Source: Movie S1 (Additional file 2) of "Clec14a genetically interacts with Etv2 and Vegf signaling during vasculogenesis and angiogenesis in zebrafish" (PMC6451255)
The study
The authors make a zebrafish mutant for clec14a, which encodes a transmembrane protein of vascular endothelial cells, and ask what it does when blood vessels first form and later sprout. They combine the mutation with morpholinos (MOs), injected at the 1-2-cell stage to knock down other genes, including the transcription factor Etv2, a key regulator of early vessel formation.

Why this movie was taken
It belongs to the test of clec14a together with etv2, in which axial blood circulation was scored. This embryo is wild type for clec14a and was injected with a low dose (0.25 ng) of etv2 MO; a companion movie shows a clec14a mutant given the same dose. Single view of the tail region of a live embryo at 48 hours post-fertilization, anterior to the right, in transmitted light with no fluorescent marker visible. No clock or scale bar is printed; the frame interval is not given.

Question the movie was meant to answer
What is the state of blood circulation in the tail of a wild-type embryo given a low dose of etv2 MO?

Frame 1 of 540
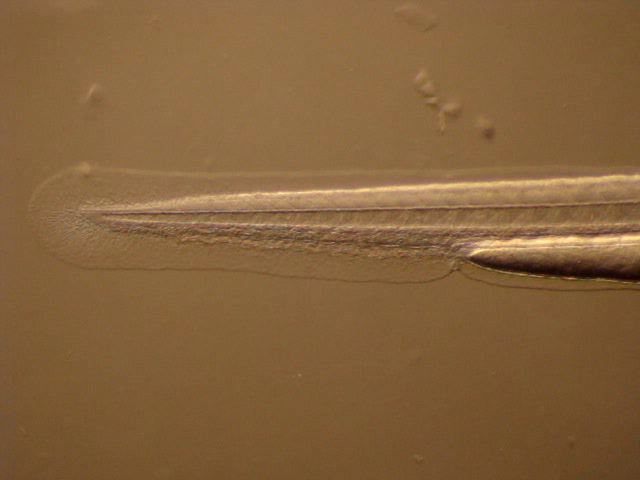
In this tail, blood should run a closed loop: the heart pumps it along the aorta beneath the notochord and into the caudal artery, and it turns near the tail tip and returns through the caudal vein plexus. In zebrafish generally, circulation starts at about 24-26 hours, so by 48 hours red cells normally stream in both directions. The loop depends on Etv2, which directs mesodermal cells to become endothelial precursors that gather at the midline and form lumenised axial vessels; strong Etv2 loss blocks this. The low morpholino dose weakens that program, testing whether an embryo with normal clec14a can still build vessels that carry blood, as the baseline for the mutant.

The embryo has formed a straight, well-proportioned tail, with segmented muscle along the axis and a smooth fin fold around it, so gross development looks intact. Ventral to the axis, a coarse, granular band extends from the end of the yolk extension almost to the tail tip, where the caudal vessels and surrounding blood-forming tissue lie. Its texture probably includes blood cells, but without a label I cannot separate them from stromal and endothelial cells. I see no obvious swelling or pooled blood. A still cannot show flow; cells changing position within this band would.

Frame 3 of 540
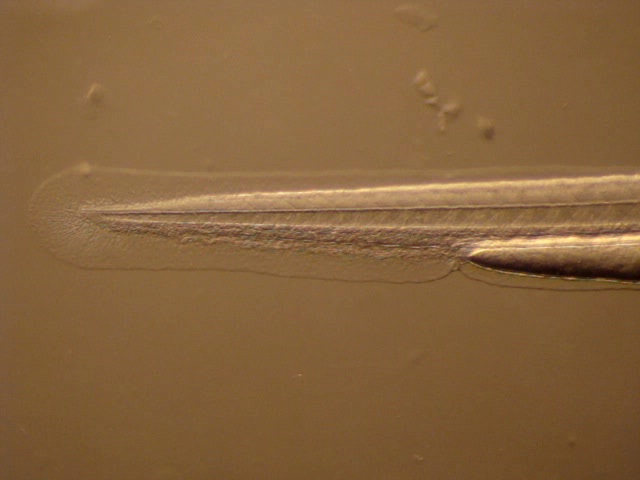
The tail is perfused, and the two halves of the loop already run in opposite directions. In the layer directly beneath the notochord, the grain of red cells shifts together toward the tail tip, as blood in the caudal artery should; along the scalloped ventral edge of the band, cells shift toward the head, as returning venous blood should. Muscle, notochord and fin hold still, so neither twitching nor drift carries the cells.

The arterial cells advance only about a tenth to a seventh of a muscle segment per frame and are slowing, while the venous cells move slightly faster. This is probably the quiet part of the cardiac cycle, when arterial pressure is running down between strokes. Opposed streams in these two layers mean that enough Etv2 activity remained to build an artery and a vein with open lumens.

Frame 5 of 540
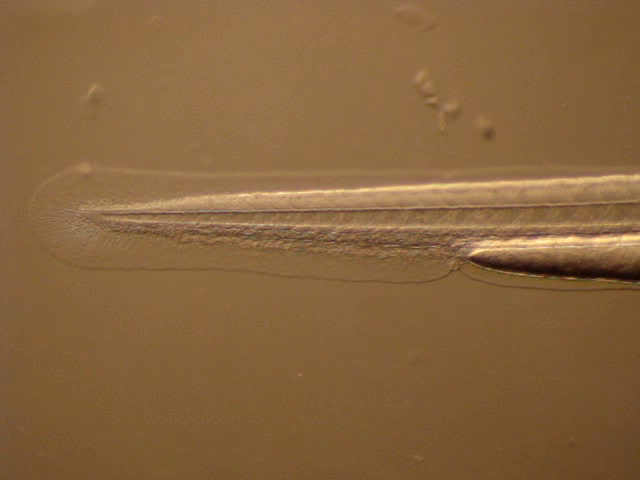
The caudal artery passes through its slowest phase without stopping: red cells beneath the notochord still creep toward the tail tip, by only about a tenth of a muscle segment per frame, before beginning to pick up. Venous cells along the ventral edge keep moving toward the head and lose less speed than the arterial ones.

Forward flow through this low point suggests that the vessels and outflow tract recoil and keep pushing blood between heart strokes, though I cannot see the heart. It also argues against a blocked tail circulation, in which cells would halt or rock back. The dark lengthwise streak just behind the tip of the yolk extension stays in place while cells pass close above it, so it is probably fixed tissue, such as a vessel wall, rather than a file of blood cells.

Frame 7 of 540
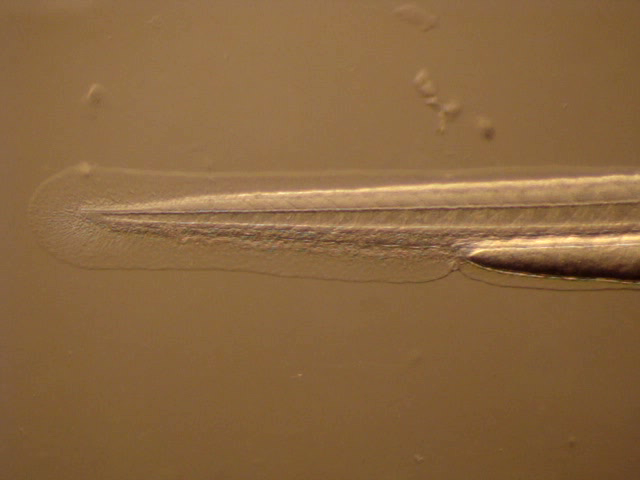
A heart stroke now reaches the tail. Red cells in the caudal artery accelerate toward the tail tip to more than twice their speed of a moment ago, advancing about a third of a muscle segment per frame, and the venous stream running headward begins to quicken as well. Arterial flow in the zebrafish tail is therefore pulsatile here, as expected when a beating ventricle drives blood through an open vessel.

The notochord and muscle do not move with the surge, so this is blood and not the embryo jerking. The band keeps its width and outline from the yolk extension toward the tail tip, without visible pooling or swelling, which fits venous drainage that keeps up with the extra inflow.

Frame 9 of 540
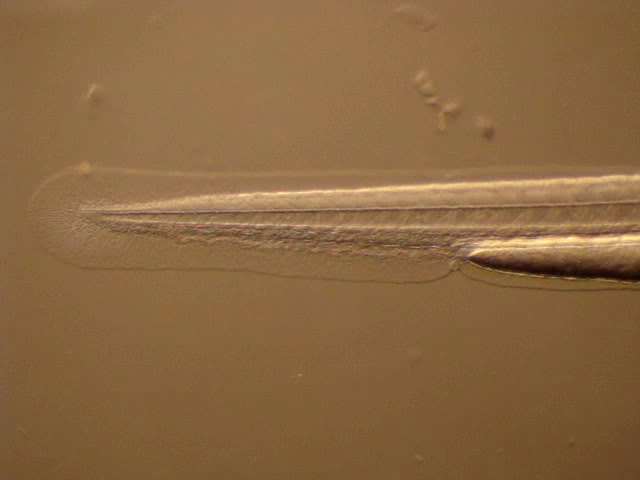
The arterial pulse peaks. Red cells beneath the notochord rush toward the tail tip by about half a muscle segment per frame, roughly four times their slow-phase speed, and then begin to decelerate. The headward venous stream reaches its own peak about a frame later and rises less, to about twice its minimum.

That small delay and weaker pulse fit pressure passing from the artery through the turn and connecting channels into the vein, with the compliant vessels and plexus smoothing each surge. An artery and vein that share one pulse are probably joined in a working loop. Individual arterial cells are hardest to follow at this moment, because they travel farther between frames than their spacing; loss of a traceable cell here means fast flow, not absent flow.

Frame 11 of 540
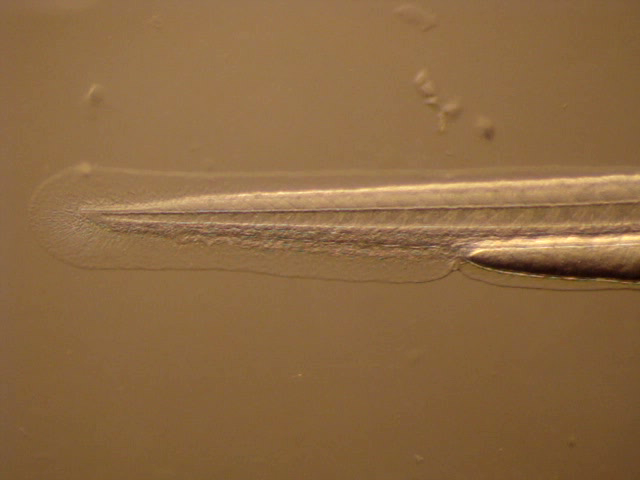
The surge subsides. Arterial red cells slow to about a fifth of a muscle segment per frame while still heading for the tail tip, and the venous stream slackens a little while still heading toward the body. This is the run-off that follows a heart stroke.

The scalloped ventral margin of the band is itself a perfused vein: cells stream headward along its whole curved course. In other zebrafish embryos the caudal vein plexus sprouts ventrally and is then remodelled into separate dorsal and ventral veins by about 42 hours (PMC6026200). A blood-carrying ventral channel here therefore suggests that venous growth, as well as axial vessel assembly, survived partial Etv2 loss in this embryo, although no endothelial marker shows its walls.

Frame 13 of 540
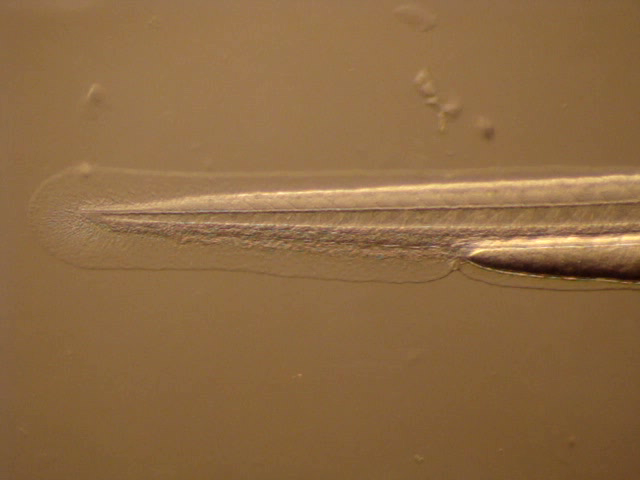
The artery enters another slow phase, with red cells drifting toward the tail tip by roughly a tenth of a muscle segment per frame, and the ventral venous stream slows toward its minimum while still moving headward. Neither stream stops or reverses, so pressure still drives blood round the tail between strokes.

The oblique boundaries between muscle segments are regular and motionless, which argues against gross morpholino toxicity and confirms that the flow is not tissue movement. In zebrafish, intersegmental vessels climb along these boundaries, and by 48 hours many carry blood from the artery to the dorsal longitudinal vessel and back to the vein (PMC8539546). Three frames are too few to tell whether these fine vessels carry cells here.

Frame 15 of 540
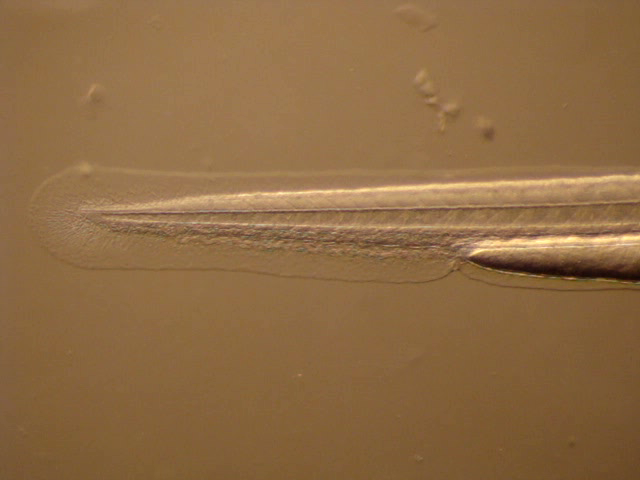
A second heart stroke arrives. Arterial flow beneath the notochord first reaches its minimum, still directed to the tail tip, and then its cells more than double their speed within a frame. About nine or ten frames separate this upstroke from the first one, which I take as the length of one heartbeat. The ventral vein continues headward and has not yet responded, as expected if the pulse reaches the artery first.

The band has a dense layer against the notochord, which carries the arterial stream, and paler tissue below, edged by the ventral vein. The tissue between the streams barely moves and probably includes vessel walls and blood-forming stroma, since in zebrafish blood stem cells begin to lodge in this plexus from about the second day.

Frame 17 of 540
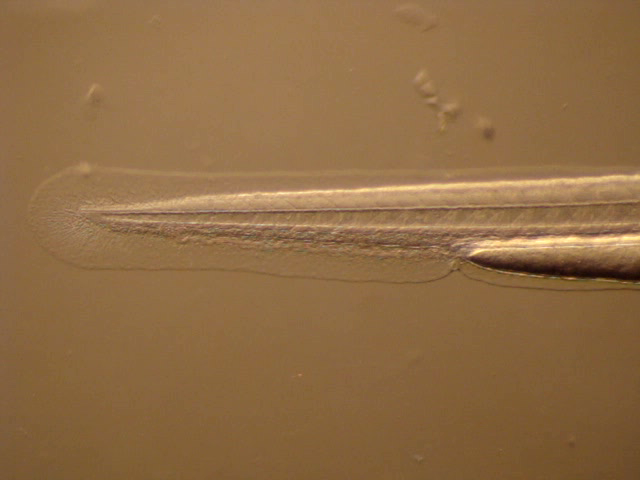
The second pulse reaches its peak. Arterial cells race toward the tail tip by about half a muscle segment per frame or more, at the edge of what can be followed from frame to frame, and the headward venous stream speeds up just behind them. The repetition shows that the first surge was a heartbeat passing through the tail and not an isolated movement.

Flow had to be seen directly, because the healthy muscle, notochord and fin could not stand in for it. Zebrafish embryos get enough oxygen by diffusion to survive several days without circulation (PMC7554775), so a well-formed tail at 48 hours would be expected whether or not the remaining Etv2 activity was enough to build open vessels.

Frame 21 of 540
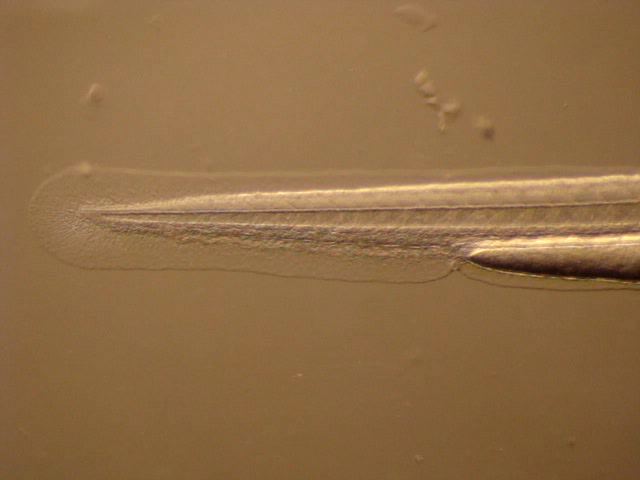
Arterial flow runs down from its second peak. Cells heading for the tail tip fall from about half a muscle segment per frame to less than a fifth, while the headward venous stream rises a little longer before slowing, its pulse trailing the arterial one by about a frame.

The dark streak behind the yolk extension stays unbroken and in place as the artery speeds up and slows. It lies along the lower edge of a second venous channel, between the artery and the ventral vein, so it is probably the floor of that vein or the tissue separating the two venous paths. The band does not swell or pool during the stroke, which suggests that the vein removes blood about as fast as the artery supplies it.

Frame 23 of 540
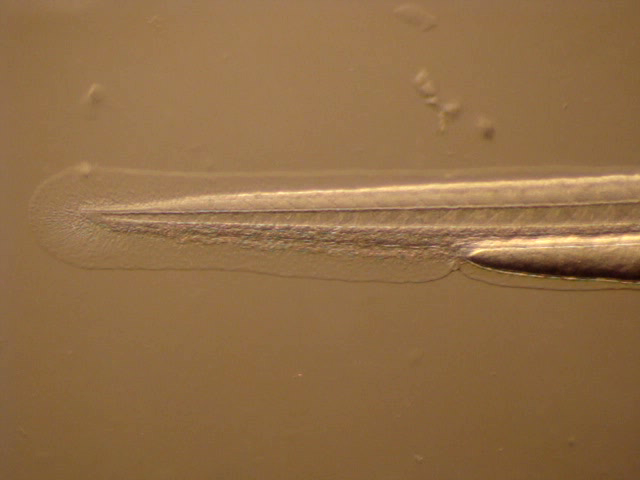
The artery is again in its slow phase, with red cells moving toward the tail tip by about a tenth of a muscle segment per frame, while the ventral vein carries cells headward at its lower, steadier speed. The streak behind the yolk extension is unchanged, as fixed tissue should be.

In other zebrafish work, red cells form without Etv2: etv2 mutants lack most endothelial cells but keep, or even gain, primitive red cells (PMC7271194). Blood cells lying in the tail would therefore not show that vessels were spared. Cells moving in ordered, opposed streams do show it, because they need a pump and continuous open channels, which endothelial cells must line.

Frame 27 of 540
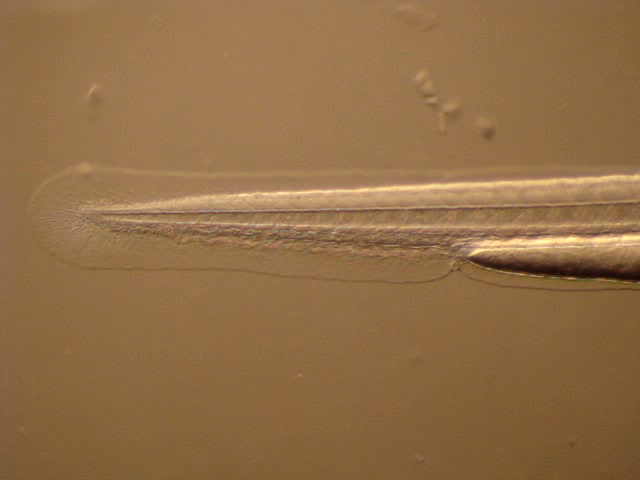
A third heart stroke sweeps through the tail. Arterial cells accelerate from their minimum to nearly half a muscle segment per frame toward the tail tip, again nine or ten frames after the previous upstroke, and the headward venous stream quickens after them. The rhythm is regular so far, which points to a heart beating steadily against an open circulation.

That open circulation probably reflects events from the first day. In other zebrafish work, Etv2 acts in vascular progenitors and is downregulated as they differentiate (PMC7271194), with Fli1b partly sharing its role (PMC12010910). A low morpholino dose would therefore mostly affect how many precursors were available. In this embryo the supply was evidently enough to form perfused axial vessels, although this view cannot count the cells.

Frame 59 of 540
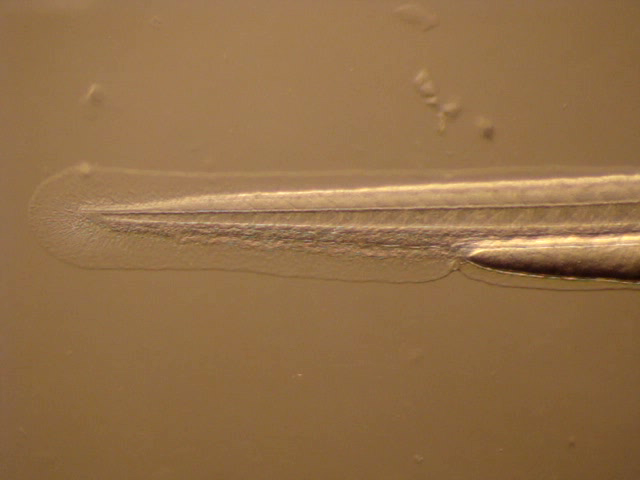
The heart drives about three more beats through the tail, and the loop carries them without interruption. With each beat, about every 9.7 frames, arterial cells surge toward the tail tip from a tenth of a muscle segment per frame to about half, and venous cells surge more gently toward the head a frame later. Neither stream reverses, and no group of cells rocks in place as stalled blood can when a heart beats against a blocked loop.

If this is video rate, the pulse corresponds to roughly 155-185 beats per minute; another study measured 173 at 50 hours at 28 degrees (PMC8589177). The true rate cannot be fixed without the frame interval. The steadier venous flow fits damping of the pulse across the connecting vessels, and the absence of swelling argues against obstruction.

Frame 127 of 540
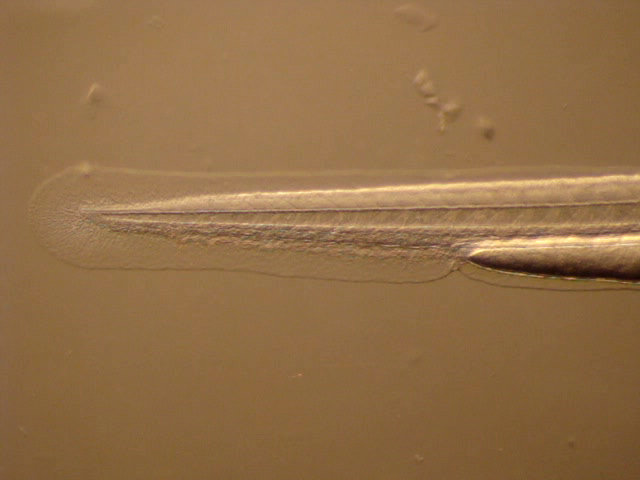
About seven regular heartbeats pass, and blood also leaves the axial vessels for the muscle segments. In the posterior half of the tail, fine intersegmental vessels carry cells dorsally from the artery in some positions and back ventrally in neighbouring ones, far more slowly than the arterial surge. In other zebrafish embryos at 48 hours, blood rises through arterial intersegmental vessels to the dorsal longitudinal vessel and returns through venous ones (PMC8539546). The same circuit seems to operate here.

These vessels sprout after the aorta has formed, so their perfusion suggests that partial Etv2 loss spared angiogenesis as well as axial assembly in this embryo. The artery still runs tailward and both venous paths headward. The band neither thickens nor empties, as expected if blood leaves the tail as fast as it enters.

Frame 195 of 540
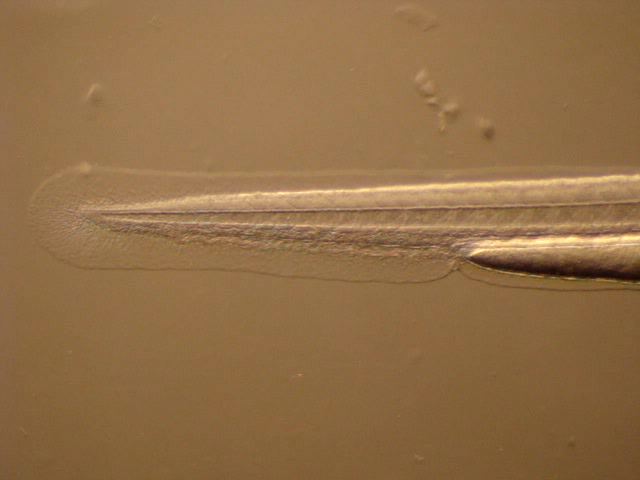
The loop closes near the tail tip. Arterial cells reach the end of the caudal artery, turn ventrally there, and come back headward in the vein. This turn lies roughly four-fifths of the way from the vent to the tip of the notochord, and beyond it no stream of cells is visible. Blood therefore does not simply take a short cut from artery to vein near the trunk. Another seven beats pass with unchanged rhythm and without any stop or reversal of flow.

Intact Clec14a may have helped a reduced pool of endothelial precursors build this working loop, but that is a guess which needs the mutant given the same dose for comparison. The dose may also simply have been too low to disturb vessel assembly in this embryo.

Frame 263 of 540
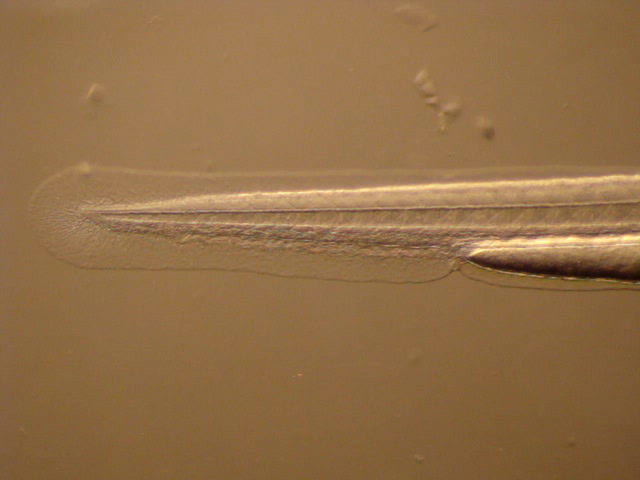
Circulation continues at the same rhythm, and venous blood returns along two paths. One channel runs below the artery, above the fixed streak, and a second follows the scalloped ventral margin; cells move headward in both, while the tissue between them stays still. In other zebrafish embryos the caudal plexus splits into a dorsal and a ventral vein by about 42 hours (PMC6026200), so this arrangement suggests that venous remodelling is well advanced here.

The ventral path encloses small static islands in places, which may be the loops left by plexus remodelling. The band keeps its width and density through another seven beats, so the tail is not gradually accumulating blood: inflow and outflow match. The intersegmental vessels also keep their individual directions, which shows stable routes rather than cells wandering between branches.

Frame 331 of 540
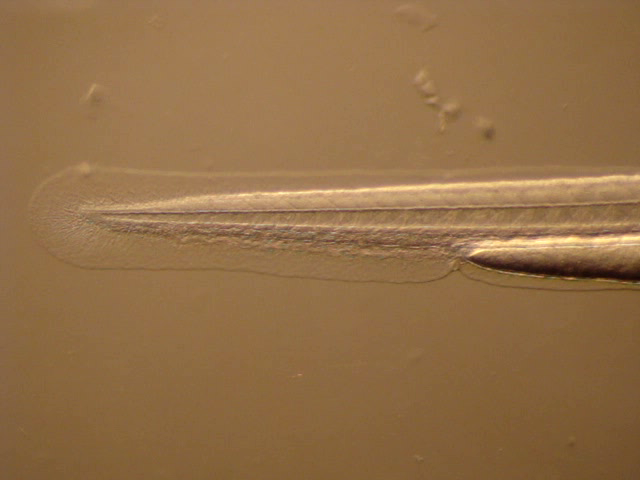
The tail circulation shows no change of state through seven further beats. Arterial cells surge and slow beneath the notochord, turn near the tail tip and return headward through both venous channels, with the same rhythm and similar speeds as before. The streak behind the yolk extension stays unbroken, so neither the vessel layout nor the flow beside it has altered.

Pulsed arterial flow is also visible above the yolk extension, where it enters the tail, and headward venous flow leaves there. The perfused loop therefore runs from the trunk through most of the tail. With reduced Etv2, failure of distal vessels to open would have left the far tail without moving cells; no such gap appears between the trunk and the turn.

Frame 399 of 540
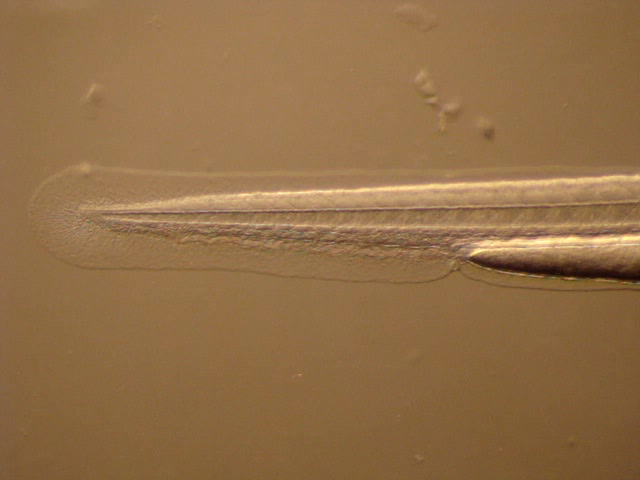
The tail circulation stays steady from beat to beat. Seven more arterial pulses run to the tail tip and venous cells return headward, without a pause, reversal or accumulation of blood. A regular rhythm and a stable difference between slow and fast phases suggest that neither the heart nor the resistance of the tail vessels is changing noticeably.

The lengthwise streak behind the yolk extension keeps the same place and contrast while cells pass immediately above it. It is therefore best read as fixed tissue at the floor of the upper venous channel. Three perfused layers can be separated by their motion: artery directly beneath the notochord, upper vein below it, and ventral vein along the scalloped margin. Without an endothelial marker I infer the walls from where cells do and do not travel.

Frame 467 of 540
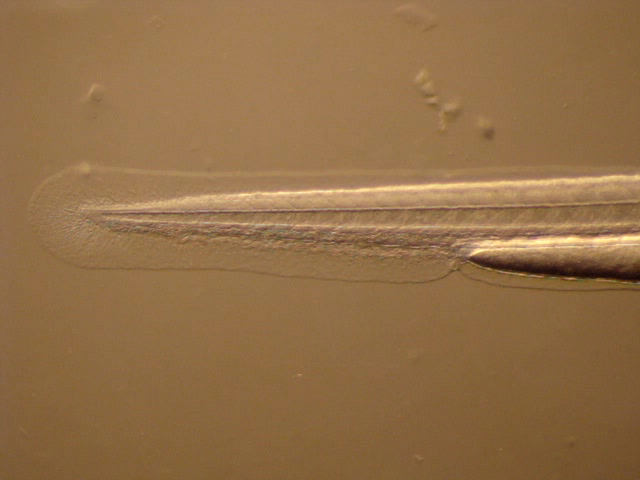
The tail circulation continues unchanged through about seven beats: tailward pulses in the artery, a turn near the tail tip, headward return in two veins, and slow opposed flow in neighbouring intersegmental vessels. The notochord, muscle boundaries, fin edge and scalloped lower margin hold their places, and the band shows no swelling or pooling. For the study's score, this tail counts as having axial circulation.

Clear flow here still describes one embryo. A low morpholino dose probably leaves Etv2 near the level needed to build open vessels, where siblings could differ, so clec14a's contribution would show in how often mutants and wild types lose circulation. Nor does present flow show that circulation is fully normal, since an uninjected sibling would be needed to compare speeds and cell numbers.

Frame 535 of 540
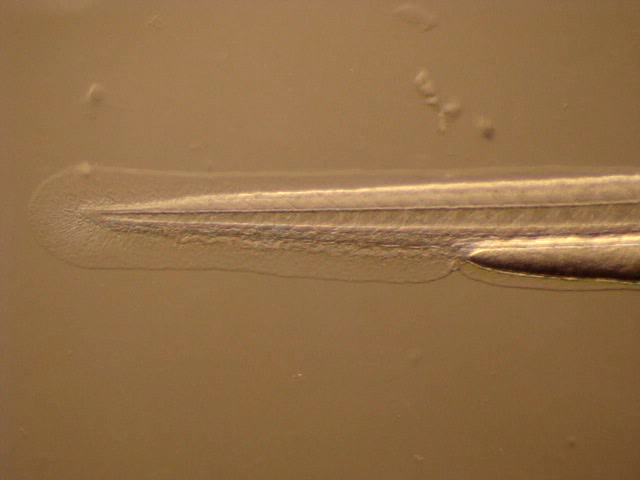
As the recording nears its end, the heart still sends regular pulses through the tail. Arterial cells surge toward the tail tip about every 9.7 frames, venous cells return headward with a weaker pulse a frame later, and intersegmental vessels keep their separate dorsal or ventral directions. No stasis, reversal or pooling appears, and the streak behind the yolk extension remains continuous.

Overall, this embryo's remaining Etv2, with normal Clec14a, was enough to build a perfused loop: an artery, a turn near the tail tip, two venous return paths and at least several intersegmental vessels. Clec14a's part in that cannot be judged from this embryo alone. It needs comparison with mutants given the same dose, and with uninjected controls to show whether the dose slowed flow at all.

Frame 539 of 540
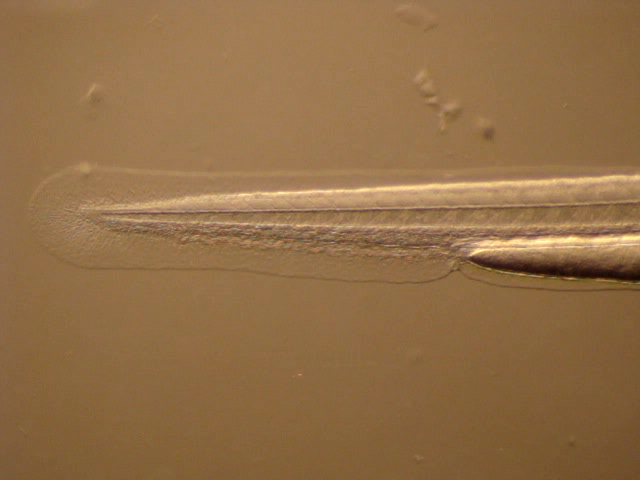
The last frames catch the tail just after another arterial pulse. Red cells beneath the notochord are still moving fast toward the tail tip and slow over these frames from almost half a muscle segment per frame to less than a fifth, while the venous streams continue headward with a smaller fall in speed. This is the same run-off that followed earlier strokes, so the movie ends with circulation intact and not in decline.

The notochord, muscle boundaries, fin edge and the streak behind the yolk extension hold still. What the movie supports is a well-formed tail with active, pulsatile circulation in both axial directions after low-dose etv2 knockdown. Whether the speed or the amount of blood is fully normal stays open without an uninjected sibling.

